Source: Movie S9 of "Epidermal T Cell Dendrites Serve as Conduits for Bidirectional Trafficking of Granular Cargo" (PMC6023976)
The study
The authors label granules inside dendritic epidermal T cells (DETCs), T cells with long projections (dendrites) that live in mouse epidermis, and film them in the ear skin of living, anaesthetised mice. They use granule tracking and fluorescence recovery after photobleaching.

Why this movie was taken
It is one of the photobleaching recordings, here with the bleached area at the base of a dendrite. The mouse is a healthy IL2p8-GFP reporter, in which only DETCs are GFP-positive in the epidermis. Blue is GFP, showing the cell. Yellow is a fluorescent antibody (AF647) against the cell's Vγ5 T cell receptor, injected into the ear skin 6 days earlier to label granules; its signal need not mean that receptor is still present. A white rectangle marks the area photobleached. The movie opens with a title card, then shows a single panel. Clock in min:sec, reaching 33:15; frame interval not stated for this movie (10-30 s in the methods). Scale bar 10 µm.

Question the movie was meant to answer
After bleaching at the dendrite base, what happens to the antibody signal there and in the rest of the cell, and how, if at all, do labelled granules move?

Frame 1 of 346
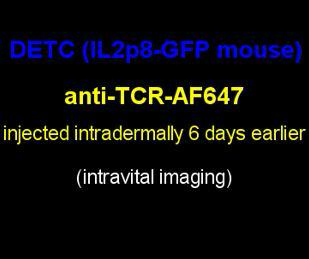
Dendritic epidermal T cells are γδ T cells that settle in mouse epidermis before birth and stay wedged between keratinocytes, with a rounded body and dendrites that probe their neighbours. From other work, most dendrites point toward the skin surface and cluster Vγ5 T cell receptors at keratinocyte contacts even in healthy skin, and the cells respond quickly to keratinocyte stress. Receptor bound by antibody at the surface can be internalised into endosomes and lysosomes. AF647 resists degradation, so after six days the anti-TCR signal probably marks mainly such compartments, whether or not intact receptor remains in them; GFP fills the cytoplasm and outlines the cell.

Bleaching destroys the dye in one place without removing the granules. Because no new antibody is being supplied, any signal returning to the dendrite base should come largely from labelled material elsewhere in the cell. Discrete spots entering would point to granule transport, probably along microtubules; a smooth, even return would favour diffusion or exchange of small vesicles; no return would suggest a stationary pool.

The cell's present state cannot yet be judged: this frame is only the title card, confirming the reporter, the label injected intradermally six days earlier, and imaging in the living animal.

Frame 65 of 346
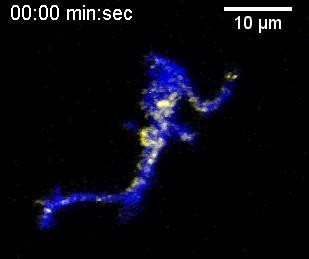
The DETC holds its internalised antibody in an uneven set of compartments, concentrated where the body narrows into its main dendrite. The GFP-filled body is about 10 µm long; the main dendrite runs roughly 25 µm and bends sharply partway, and a shorter curved dendrite leaves the other side. Anti-TCR label is sparse in the far part of the body, probably because the nucleus fills it, and dense at the dendrite side. In other T cells, lysosomes gather around the centrosome, so a similar microtubule hub may lie here.

A ring of label about 3 µm across sits at the dendrite base. It could be granules clustered around an unlabelled structure, one large vacuole, or label at a surface contact; one frame cannot decide. Two short side projections leave the cell beside it, and the stouter one carries its own spot of label, so even these fine extensions can hold labelled compartments. Smaller spots dot both dendrites out to their tips, so labelled material lies on both sides of the base and could resupply it from either. No depleted zone is visible, making this the apparent baseline; movement cannot yet be judged.

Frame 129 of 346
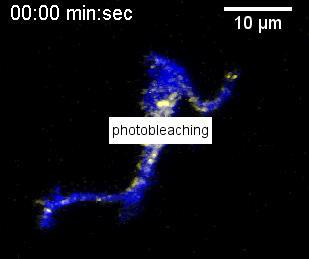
The DETC has not visibly changed: the clock still reads 00:00, and every part of the cell that remains in view matches the baseline, including the bright compartment in the body and the spots along both dendrites. This is the same moment held while the bleaching step is announced, so it says nothing about whether granules are still or moving. The white caption panel is probably also the rectangle that marks the bleached area. It spans about 4 µm along the dendrite and 15 µm across it, taking in the ring of label at the base and most of both side projections.

Labelled compartments lie on both sides of that stretch, in the body and farther along the dendrite, and either group could supply the base. The next images should also test whether the cell tolerated the laser. If GFP still fills the base while the anti-TCR signal is gone, the dendrite is intact and only the dye was lost; retraction or blebbing would instead suggest light damage.

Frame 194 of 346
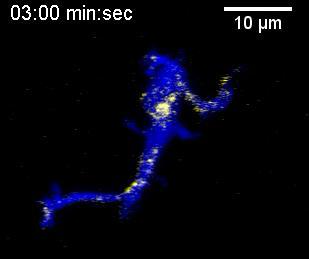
The DETC's dendrite base has lost its anti-TCR label but remains structurally intact. At 03:00 the ring is gone and a stretch of roughly 3 µm is almost bare, its label down to about a twentieth of baseline, while GFP fills it evenly, without blebbing or retraction. GFP was either spared by the laser or refilled quickly by diffusion. The two side projections seen before bleaching are still there, but the stouter one has lost its labelled spot, so it was probably bleached too.

Labelled granules persist on both sides, in the body and farther along the dendrite. A few specks lie at the body-side edge; they may be early arrivals or granules the laser missed. If bleaching ended well before 03:00, the sharp gap argues against a large, freely diffusing pool, including mobile surface receptor, and favours label held in discrete compartments.

The body's bright compartment now looks rounder, about 2 µm across, and lies just under 1 µm nearer the base. Clustering or movement of granules could explain this, but so could a small focus shift.

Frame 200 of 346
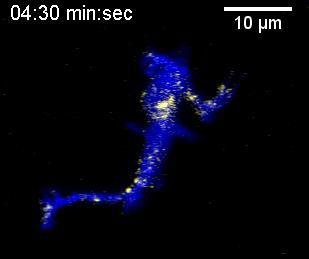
The DETC's dendrite base has not refilled over these 90 seconds. Its GFP-filled shaft stays nearly bare of anti-TCR label, with only scattered specks that do not persist, and the labelled zones on either side have not visibly closed in. Free diffusion across about 3 µm should take seconds to tens of seconds for soluble or mobile membrane protein, so the label is probably held in granules that are tethered, or that only jostle locally. The base and its two side projections keep their form, so light damage remains unlikely.

In the body, the bright compartment changes from a round mass to a bright core with a separate band of label on its base-facing side, evident from about 03:45. This suggests a cluster of granules rearranging, though a focus shift could reveal different members. The core now lies slightly farther from the base, so the earlier apparent approach was probably not directed transport. Granules at the dendrite's bend remain nearby, resolving into two spots, with no clear run toward the base.

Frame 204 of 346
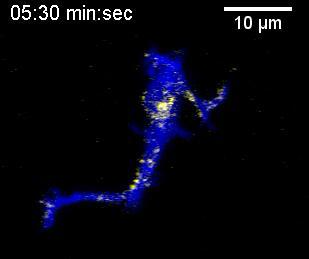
The DETC still has not resupplied its dendrite base: at 05:30 the GFP-filled shaft holds only a few faint specks of anti-TCR label, none of which persists or brightens. At the far edge of the gap, one labelled granule stays at nearly the same place from about 04:45, so a source lies within a couple of micrometres but does not advance. This strengthens the case for tethered or confined granules over a freely mixing pool. At the dendrite's bend, the paired granules shift relative to each other by only about half a micrometre, which is local jostling rather than a directed run.

In the body, the bright compartment keeps an arm toward the short dendrite until 05:15, then appears as a rounder core with a separate spot, as expected for several packed granules rather than one vacuole. The short dendrite also looks thinner, with a fine extension at its bend; because the GFP outline narrows elsewhere too, a slight focus change could explain both.

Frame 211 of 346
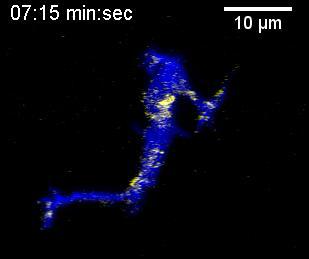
The DETC can move labelled cargo quickly inside its main dendrite, even though its bleached base remains almost unsupplied more than four minutes after the gap was first seen. In the thin outer stretch beyond the bend, label steps inward by about 3.5 µm, roughly from 05:30 to 06:30, and reaches the bend. Its brightness varies between images, so more than one granule may be involved, but an inward run by a microtubule motor would explain it. The brightest granule near the bend shifts well under 1 µm, so moving and held granules share the same dendrite.

GFP fills the base, but at 07:15 anti-TCR signal is still sparse between the body's labelled band and the granules about 3 µm farther out. The body's bright core draws out into an elongated mass that ends about 1 µm farther from the base, toward the short dendrite, while a dimmer band stays behind on its base-facing side, probably through resorting of neighbouring granules.

At the short dendrite's bend, a broader GFP-filled lobe appears from about 06:15 and persists, with label inside. This could be local protrusion, but the neighbouring fine extension fades, so tilting or refocusing remains possible.

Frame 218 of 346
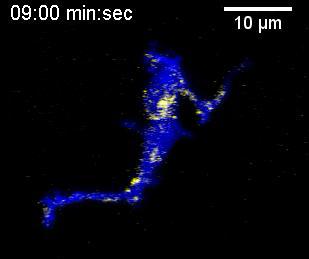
The DETC is beginning to return a little label to its dendrite base. At 09:00, about six minutes after the gap was first seen, the base is about three times brighter than at 03:00, though still only about an eighth of its pre-bleach level. The rise exceeds detector noise, because label over the nuclear part of the body stays flat and the tissue outside the cell stays dark. No discrete granule crosses, so small vesicles arriving mainly from the body are the likelier source.

At the gap's outer edge, two labelled granules draw together: the farther one moves about 1 µm toward the body, and by 09:00 a single bright spot stands where both converge. Clustering or fusion would explain this. The bright granule near the main dendrite's bend stays put. In the body, the bright core and the band on its base-facing side become joined by label from about 07:45 to 08:45, as expected for granules held around a common anchor.

The cell's outline is more active: one side projection at the base lengthens by more than 1 µm and the short dendrite's tip gains a faint, thin extension a few micrometres long, probably by actin-driven probing, although a focus shift could add to this.

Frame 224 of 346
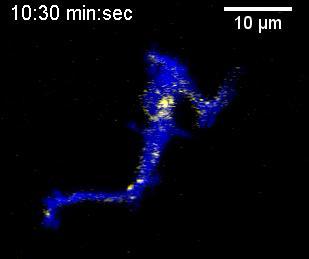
The DETC makes no further headway in refilling its dendrite base: at 10:30, some seven and a half minutes after the gap was first seen, GFP fills the shaft but anti-TCR label stays at the low level reached by 09:00. Single specks at 09:15 and 10:15 do not persist or travel, and the merged spot at the gap's outer edge moves only a few tenths of a micrometre, so neither neighbouring pool is delivering a visible granule.

Granules near the main dendrite's bend do rearrange. A bright granule with a fainter neighbour becomes a streak by about 10:00, then two more equal spots within the same 2 µm. Granules sliding past or touching one another would explain this, as would a tubular compartment briefly forming; neither moves label toward the base. The body's cluster likewise reshapes in place.

One side projection ends up to 1 µm shorter and the short dendrite's faint tip draws in, so their earlier extension was probably probing or a focus shift rather than sustained growth. The short dendrite's suddenly broad bend has an abruptly cut edge, suggesting tissue motion during the scan.

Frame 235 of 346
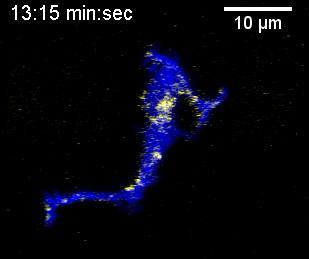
The DETC sends a labelled granule outward along its main dendrite, a clear directed run. From 10:45 to 12:15 a compact anti-TCR spot travels from just beyond the bend almost to the dendrite's tip, about 7 µm in 90 seconds and in one direction, then stops near the terminal lobe. Such speed and persistence fit motor transport along microtubules rather than jostling; from other work, kinesins carry lysosomes outward and dynein carries them back (PMC9452499).

Other granules stay local: the pair near the bend separates and closes up again within 2 µm, and the spot at the gap's outer edge brightens without advancing. In the bleached base, label thickens on the body side, where the band's edge advances by about 0.3 µm; the half away from the body stays almost bare. This rise is larger than the faint noise outside the cell.

The short dendrite's tip draws in by about 3 µm between 10:30 and 13:15, still carrying label. Progressive shortening fits retraction through actin turnover better than a single focus jump, though gradual tilting remains possible. One side projection at the base almost disappears and the other dims, while the shaft stays intact. The short dendrite's broad bend narrows again by 11:00, supporting tissue motion as its cause.

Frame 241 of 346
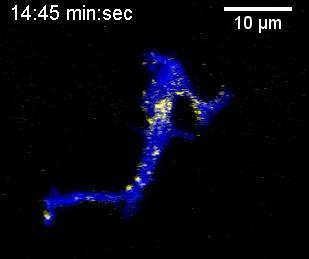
The DETC is refilling its bleached dendrite base from the body side. Between 13:15 and 14:45 the body's base-facing band extends into the base, mostly along one edge of the shaft, and label in the half nearer the body rises by about 40%. The core and band join again at the same time, so granules are probably spreading out of the body's cluster rather than only reshaping within it. Focus change alone would not easily explain a gain confined to this side while GFP in the base stays constant. Label rises only slightly in the half away from the body.

The granule at the gap's outer edge moves a few tenths of a micrometre toward the body, a small shift within a tether rather than the start of a run. The pair near the main dendrite's bend barely moves. At the main dendrite's tip, two labelled spots give way to one by about 13:45; they may have clustered or fused, or one may have left focus.

The short dendrite has stopped retracting. The fainter side projection at the base partly returns, so its earlier fading was not lasting loss. Actin-driven probing could produce this, but a slight focus change also fits.

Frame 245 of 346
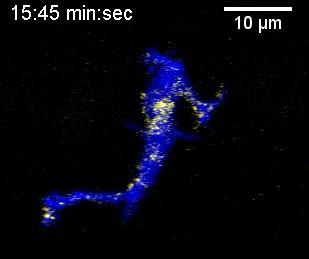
The DETC continues to push label from its body into the bleached base. By 15:45 the body's band reaches about the level of the side projections, and the half of the base nearer the body is about as densely labelled as before bleaching, while the half away from the body remains sparse. Many small specks, not one travelling granule, make up the advance, which fits gradual spread of small compartments.

At the gap's outer edge the granule holds its place until 15:15, then shifts about half a micrometre away from the body by 15:45 and looks more diffuse. This undoes its earlier inward shift, as expected for a granule on a loose tether. About 2 µm of sparsely labelled shaft still separates it from the body's band, so refilling comes mainly from the body.

The pair near the main dendrite's bend appears merged, separate or streak-like from image to image without going anywhere. At that dendrite's tip, the single spot resolves into several by 15:45, so the earlier change was probably clustering or focus, not fusion.

Both side projections at the base persist and end up to 1 µm farther out, which favours actin-driven probing. The short dendrite's tip thins slightly, by retraction or a tilt out of focus.

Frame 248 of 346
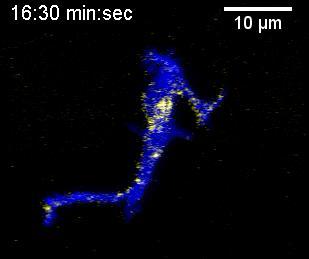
The DETC's advance of label into its dendrite base pauses: by 16:30 the half nearer the body remains well labelled, slightly less than at 15:45, while the half away from the body is still sparse. A few specks line one edge of the shaft, but no granule can be followed across, so the material already delivered seems to be held where it arrived.

The signal at the gap's outer edge, diffuse at 15:45, condenses into a compact bright spot by 16:15, only about half a micrometre away. Several granules gathering or one returning to focus could explain this; growth from new antibody is unlikely.

In the body, the core and base-facing band merge by 16:15 and partly separate again. Near the main dendrite's bend, the inner granule holds still while its outer neighbour dims and a spot brightens over a micrometre farther out. This could be a short outward step, although faint label was already there.

Both side projections shorten slightly, as expected for reversible probing or a slight focus change.

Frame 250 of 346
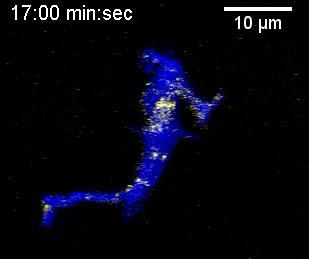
The DETC's granules show no advance toward the bleached base's bare half in this short interval. By 17:00 the spot at the gap's outer edge appears as two, about 1.3 µm apart across the shaft. Two clustered granules parting would explain this, but in the same image the GFP-filled shaft is about 1 µm wider on that side only. Tissue movement between optical sections could have imaged one granule twice, or refocusing could have revealed another, so this is weak evidence for separation or fission.

The base keeps its label in the half nearer the body and stays sparse in the other half. Near the main dendrite's bend, the farther-out spot dims as one closer in brightens, so the earlier outward step was not sustained transport. The body's bright core flattens, with dimmer label still linking it to the base-facing band.

One side projection also looks longer, but the same tissue movement or focus change could contribute to this apparent probing.

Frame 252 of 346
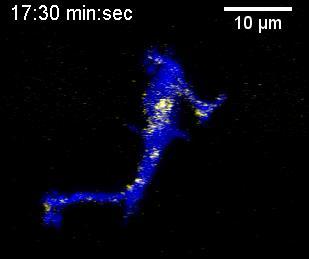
The DETC's granule at the gap's outer edge is again a single spot. By 17:15 it lies close to where the steadier member of the 17:00 pair was, slightly elongated, and it stays there, broader, at 17:30. The shaft narrows back over the same two images, so the brief pair was more likely tissue movement or a granule passing through focus than fission. A faint speck about 1.5 µm closer to the body at 17:15 does not persist. The base holds its label on the body side, while the half away from the body has only scattered specks more than fourteen minutes after the gap was first seen.

In the body, a second bright focus appears about 2 µm toward the base at 17:15, then is lost as the core rounds up, another brief rearrangement. Label at the short dendrite's bend condenses into a compact spot, probably by local clustering.

One side projection shortens, while the main dendrite's tip gains a small GFP-filled lobe beside it. Reversible actin-driven probing would explain both, though tissue movement during the scan also doubled the tip's outline earlier.

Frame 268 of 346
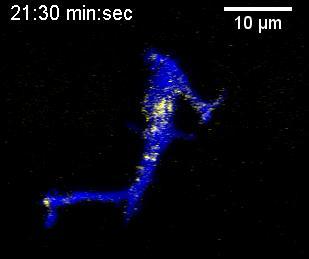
The DETC carries a labelled granule along its main dendrite toward the bleached base. The bright granule that had sat near the bend since the start of the post-bleach images leaves it after 19:30. A matching spot then lies about 1.5 µm closer to the body at 19:45, 2.7 µm at 20:15 and nearly 4 µm at 21:00. The run averages about 2.5 µm per minute, with a pause, as expected for a microtubule motor. Label around the bend halves as it leaves, which argues against unrelated granules merely changing brightness. The traveller stops beside the granule at the gap's outer edge, and the two sit side by side across the shaft.

It does not enter the base, yet the base keeps filling. More specks occupy the half away from the body, so overall label reaches about a third of its pre-bleach level. On the body side, label condenses from 19:30 into a small focus that does not advance. The body's main cluster gains a second focus beside it, clear from 20:15, probably another local rearrangement.

The main dendrite's terminal lobe narrows, consistent with reversible probing or tilt.

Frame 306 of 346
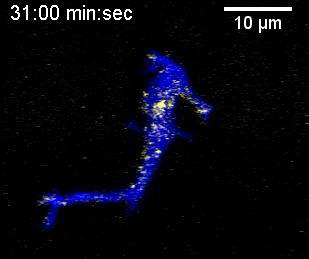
The DETC's bleached base becomes labelled along its whole length. Between 22:00 and about 26:00 specks fill the half away from the body, so the bare gap closes. Overall label then levels off at about a third of its pre-bleach level, similar to the unbleached shaft just beyond. GFP there stays constant and noise outside the cell is far too faint to explain the gain. No granule can be followed across, so many small compartments spreading in, chiefly from the body, explain it better than one or two large granules. The body-side focus peaks at 24:45 and then disperses into specks along the base, as this spread would predict.

The granule that arrived from the bend has not gone farther: it remains one of a pair across the shaft at the former gap's outer edge. The pair spreads by 29:30, one member ending about 1 µm closer to the body. The bend stays depleted. The body's cluster reshapes in place, and the main dendrite's bright tip spot breaks into weaker ones.

The short dendrite's outer arm shortens stepwise from about 22:30 and is nearly gone by 31:00, a loss of about 2.5 µm, with label remaining at the blunted tip. Such slow, progressive loss fits actin-based retraction that keeps its cargo, and a single focus jump would not produce it. The spur at the main dendrite's bend also shortens by more than 1 µm.

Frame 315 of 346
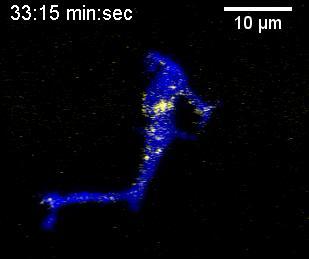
The DETC ends the recording with its dendrite base partly relabelled, thirty minutes after the gap was first seen. Specks and small granules now lie along the whole former gap, at about a third of the pre-bleach level and with little net change since 31:00, so recovery has levelled off. A small spot is recognisable on the body side of the base, level with the side projections, from about 32:15 to 33:15. It persists longer than earlier specks, as expected for a granule that has settled there, though none could be followed in.

The paired granules at the former gap's outer edge trade brightness, yet finish almost where they were at 31:00. The body's cluster broadens at 31:15 and then compacts in place, as expected for granules sharing a loose anchor. Both side projections keep their GFP but carry little label. One fades as the opposite one lengthens slightly, through probing or tilt, and the short dendrite's strong retraction has stopped, with up to 1 µm of GFP-filled tip reappearing.

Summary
The DETC keeps antibody internalised over six days in discrete compartments, probably endosomes and lysosomes: a dense cluster at the dendrite side of the body and smaller granules along both dendrites. After bleaching, the base of the main dendrite has about a twentieth of its anti-TCR label at 03:00, yet GFP still fills it, so the dendrite survived. Label then returns slowly. The base holds about an eighth of its original signal at 09:00, gains a clear advance of small specks from the body between about 13:00 and 15:45, is labelled along its whole length by about 26:00, and levels off near a third. Most bright granules jostle within 1–2 µm, but some make directed runs: one travels about 7 µm outward from near the bend toward the tip between 10:45 and 12:15, and one travels nearly 4 µm inward from the bend to the gap's outer edge between 19:30 and 21:00. Meanwhile the short dendrite shortens by about 3 µm from 10:30 to 13:15 and about 2.5 µm more from 22:30 to 31:00, while small side projections lengthen and shorten.

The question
The movie answers this largely. The bleached base recovers partly and gradually, first and most strongly on the body side; its far half stays sparse until after 20:00. GFP in the base is constant and label over the nuclear part of the body does not rise, so focus and noise do not explain the gain. Minutes-long, patchy recovery argues against a freely diffusing pool and favours many small compartments spreading in, chiefly from the body. Granules move in three ways: local back-and-forth shifts, this slow spread, and occasional fast runs in both directions, at about 2.5 µm per minute inward and 5 µm per minute outward. No single bright granule can be followed across the base, and the inward traveller stops at its edge. The bleaching itself and the first moments afterwards are not shown, and the single pre-bleach image looks smoother than the later ones, so the recovered fraction is approximate.

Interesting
1. One dendrite carries runs both toward the tip and toward the body. From other work, kinesins move lysosomes outward and dynein moves them inward (PMC9452499), so two-way microtubule transport is likely. Confidence in the runs is high; in the motors, low. Microtubule disruption or motor inhibition with faster imaging would test it.

2. The base refills mainly from the body's cluster, which keeps its place while part of it spreads out. An anchor near the centrosome that releases small compartments could explain this. Confidence in the direction is moderate to high; in the anchor, low. Photoconverting only the cluster and following its label would test it.

3. The short dendrite withdraws in stages while the main dendrite keeps its length, and label remains in the shortening arm. From other work, most DETC dendrites are anchored apically and stay still at their ends, while others project basally and extend and contract (PMC11814495); the short dendrite may be of the second kind. Confidence is moderate, since tilt could contribute. Depth-resolved imaging with unbleached cells as controls would show the dendrite's orientation and whether retraction is light-induced.

